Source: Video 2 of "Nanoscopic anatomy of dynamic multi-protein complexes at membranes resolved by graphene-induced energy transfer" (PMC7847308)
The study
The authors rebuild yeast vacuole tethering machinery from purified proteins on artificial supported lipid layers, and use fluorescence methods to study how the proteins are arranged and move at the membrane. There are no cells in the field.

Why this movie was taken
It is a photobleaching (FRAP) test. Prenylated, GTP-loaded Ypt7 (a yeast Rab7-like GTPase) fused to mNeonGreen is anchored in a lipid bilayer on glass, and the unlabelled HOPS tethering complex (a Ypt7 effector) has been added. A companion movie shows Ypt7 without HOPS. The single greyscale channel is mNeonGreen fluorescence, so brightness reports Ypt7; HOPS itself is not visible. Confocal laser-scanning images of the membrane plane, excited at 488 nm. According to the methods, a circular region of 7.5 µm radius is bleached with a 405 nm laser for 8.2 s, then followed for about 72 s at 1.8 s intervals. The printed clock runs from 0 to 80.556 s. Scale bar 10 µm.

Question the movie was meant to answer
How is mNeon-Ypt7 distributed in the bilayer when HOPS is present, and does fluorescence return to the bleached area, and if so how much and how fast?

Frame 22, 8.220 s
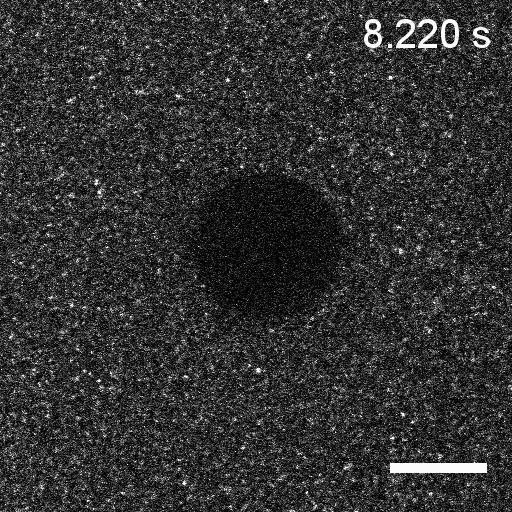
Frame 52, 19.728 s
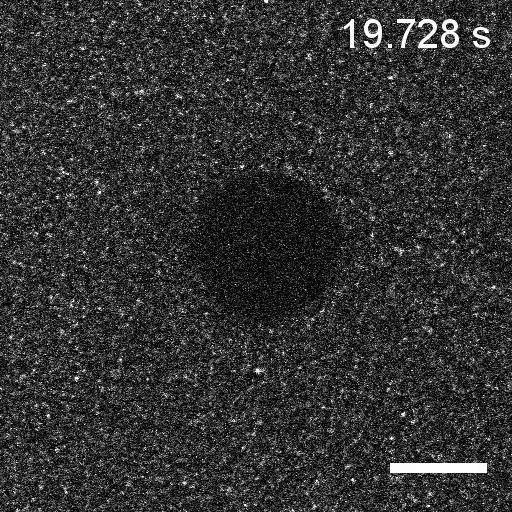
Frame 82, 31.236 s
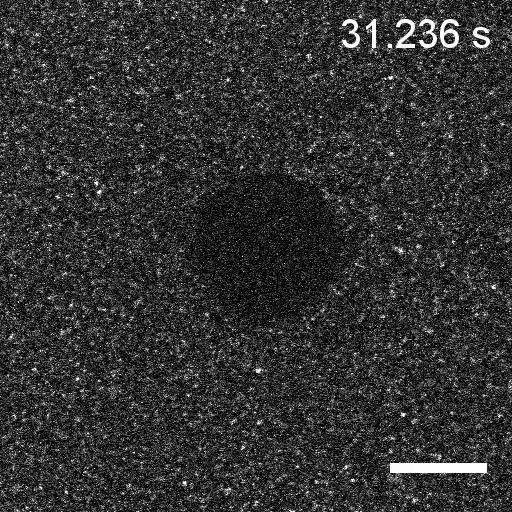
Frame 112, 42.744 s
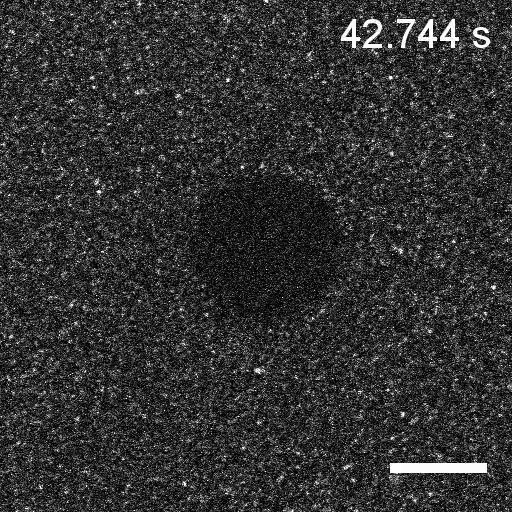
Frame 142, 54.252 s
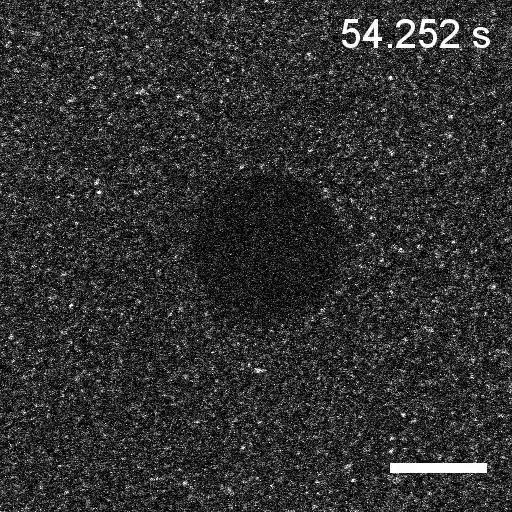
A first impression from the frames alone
Ypt7 splits into a fast pool and an immobile pool, with no obvious slowed intermediate. Frames: the disc brightens mainly in the first 10-20 s after bleaching, then levels off while still dark, and its rim neither moves in nor widens to the end. Earlier notes put the returning part at about a quarter (a third after correcting for sheet dimming), with a half-time of 7-8 s, against about 6 s in the HOPS-free companion. Inference: HOPS seems to change how many Ypt7 molecules move rather than how fast the movers go. Small HOPS-Ypt7 oligomers should give an intermediate, slowed pool. An all-or-none split looks more like a gel fraction plus free monomers (sol-gel). The nearly free speed also implies that the fixed material barely obstructs the bilayer, so it should cover far less area than would block diffusion. Mobile Ypt7 may be unbound, outnumbering HOPS, or unable to bind because it is inactive.

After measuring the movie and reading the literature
Bleached Ypt7 spots slowly and partly refill
In the one movie with the HOPS tethering complex, more than half of the membrane-bound Ypt7 sits in spots that do not move, yet bleached spots regain about a tenth of their brightness within about a minute, so a clean split into 'stuck' and 'free' Ypt7 is doubtful.

Ypt7, a membrane-anchored Rab GTPase, spreads evenly in a glass-supported bilayer, but with its effector HOPS it gathers into dots. The first reader proposed an all-or-none split: a fixed gel plus Ypt7 moving at nearly free speed. What would settle this (HOPS titration, lipid-dye FRAP, single-molecule tracking, a repeat movie) is not available, and the two tests I could run on speed and on a slow pool are not decisive. All numbers are from one HOPS movie and one control.

The basic observation holds. The disc regains about a quarter of its signal, with a half-time of 9.9 s against 7.4 s without HOPS, and its rim stays at 74 px without widening. Spots outside keep 97 % of their pattern over 66 s. In the control the rim blurs away and 93 % is mobile.

Whether the movers are slowed is unsettled. Radial fits give D about 1.2 µm²/s with HOPS and 3.8 without, or 1.5-2.4 against 3.8-5.1 on part of the profile; equal D would give equal half-times in simulation, yet they differ 1.33-fold. Against this, interior rings accept D 3.8 almost as well, the scaled control reproduces much of the HOPS recovery, and the control fit is poor. A slow third pool improves the HOPS fit, but also the control fit.

A separate test asked where returning light goes. Of 79 bleached spots, 68 are above local background late and 26 exceed the 95th percentile of random positions, where 4 are expected; mean return is 10 % of their contrast. In the control, 33 of 64 are above background, no better than chance. In the core, spots refill later than the disc as a whole. This is seen; its cause is not tested. Slow exchange of mobile Ypt7 into the clusters fits best, and the lag argues against simple fluorophore recovery in place, but that and extra membrane at the spots remain possible.

The source paper plots the recovery curves of three experiments and states clustering and loss of mobility. The nearest opened paper, on nephrin clusters, shows the same kind of exchange, but nearly complete.

Conclusion: partial immobilisation is real and already published. The strict all-or-none reading is weakened by the small refilling but not excluded, since about 90 % of spot signal stays fixed. Sol-gel behaviour and low area coverage are untested. Interest is modest.

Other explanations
1. All-or-none gel plus free monomers at unchanged D (the finding). For: half-times differ only 1.33-fold; the control scaled by 0.39-0.46 reproduces interior and early halo; interior rings accept D 3.8; exchange is only about 10 %. Against: joint fit with D 3.8 is worse (2.75 against 2.10); equal D predicts a half-time ratio of 1.0; spots partly refill. About 30 %.

2. Broad continuum of mobility. Against: misfit 2.60 against 2.10 for two pools; one pool gives 6.5. About 5 %.

3. Photophysical recovery in place. For: uniform recovery alone fits fairly well (2.41) and would restore spots. Against: spot pattern lags total recovery and starts near zero in the core; control spots show no clear return, 33 of 64, though they are fewer and dimmer; HOPS on graphene shows no recovery, though quenching there may change photophysics. As main recovery 5 %; as the source of refilling about 25 %.

4. Extra membrane at the spots (for example stuck vesicles), so that mobile Ypt7 merely looks brighter there. Against: the lag. Not testable without a lipid dye. About 15 % for refilling.

5. Different membrane fluidity between the two samples. No lipid-dye control; a DNA probe recovers almost fully on glass. About 20 % for the speed difference.

6. Focus drift or scaling. The far field dims about 10 %, but fits with free per-image scale and several backgrounds keep the D difference, and refilling is an increase, opposite to dimming.

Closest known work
Nearest opened: PMC4238058. Nephrin/Nck/N-WASP on supported bilayers, FRAP inside and outside clusters. Same: multivalent soluble partners cluster a membrane protein, clusters exchange with the surroundings, and a passage reports recovery appreciably slower than without Nck/N-WASP. Differs: those clusters recover almost fully in tens to hundreds of seconds, Ypt7 spots by about 10 % in 70 s. Left as new: a measured small refilling of Ypt7-HOPS spots, in one movie.

PMC7847308 (source, opened): same movies, curves and clustering claim; no refilling or D analysis found.

PMC6650801 (opened): EGFR in cells slows on activation while its FRAP immobile fraction hardly changes (0.14 to 0.15). Shows the two can change separately; different system.

PMC7279886 (opened): Rab5 with Rabex5/Rabaptin5 forms domains on supported bilayers, with FRAP in domains. Same protein class; no mobile-pool analysis in the passages returned.

PMC9361016 (opened): methods paper for bilayer condensates and FRAP fluidity checks.

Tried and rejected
One-pool, continuous and uniform-recovery-only models fit worse than two pools. A 1.6 s bleach did not bring HOPS D up to control; background 4-15 and shorter windows did not either. The control-as-template test favoured unchanged speed, so that reading is not excluded. The third-pool gain is not used as proof because the control gains too. In the control core the pattern slope also rises (0.005 to about 0.2), but this is noisy and outlier-driven: 8 of 17 spots above background, median -0.05; control rings give slightly negative slopes. My first control disc centre and radius were wrong because its bleach edge is blurred, and were redone. Searches for HOPS on bilayers and mNeonGreen switching gave nothing closer.

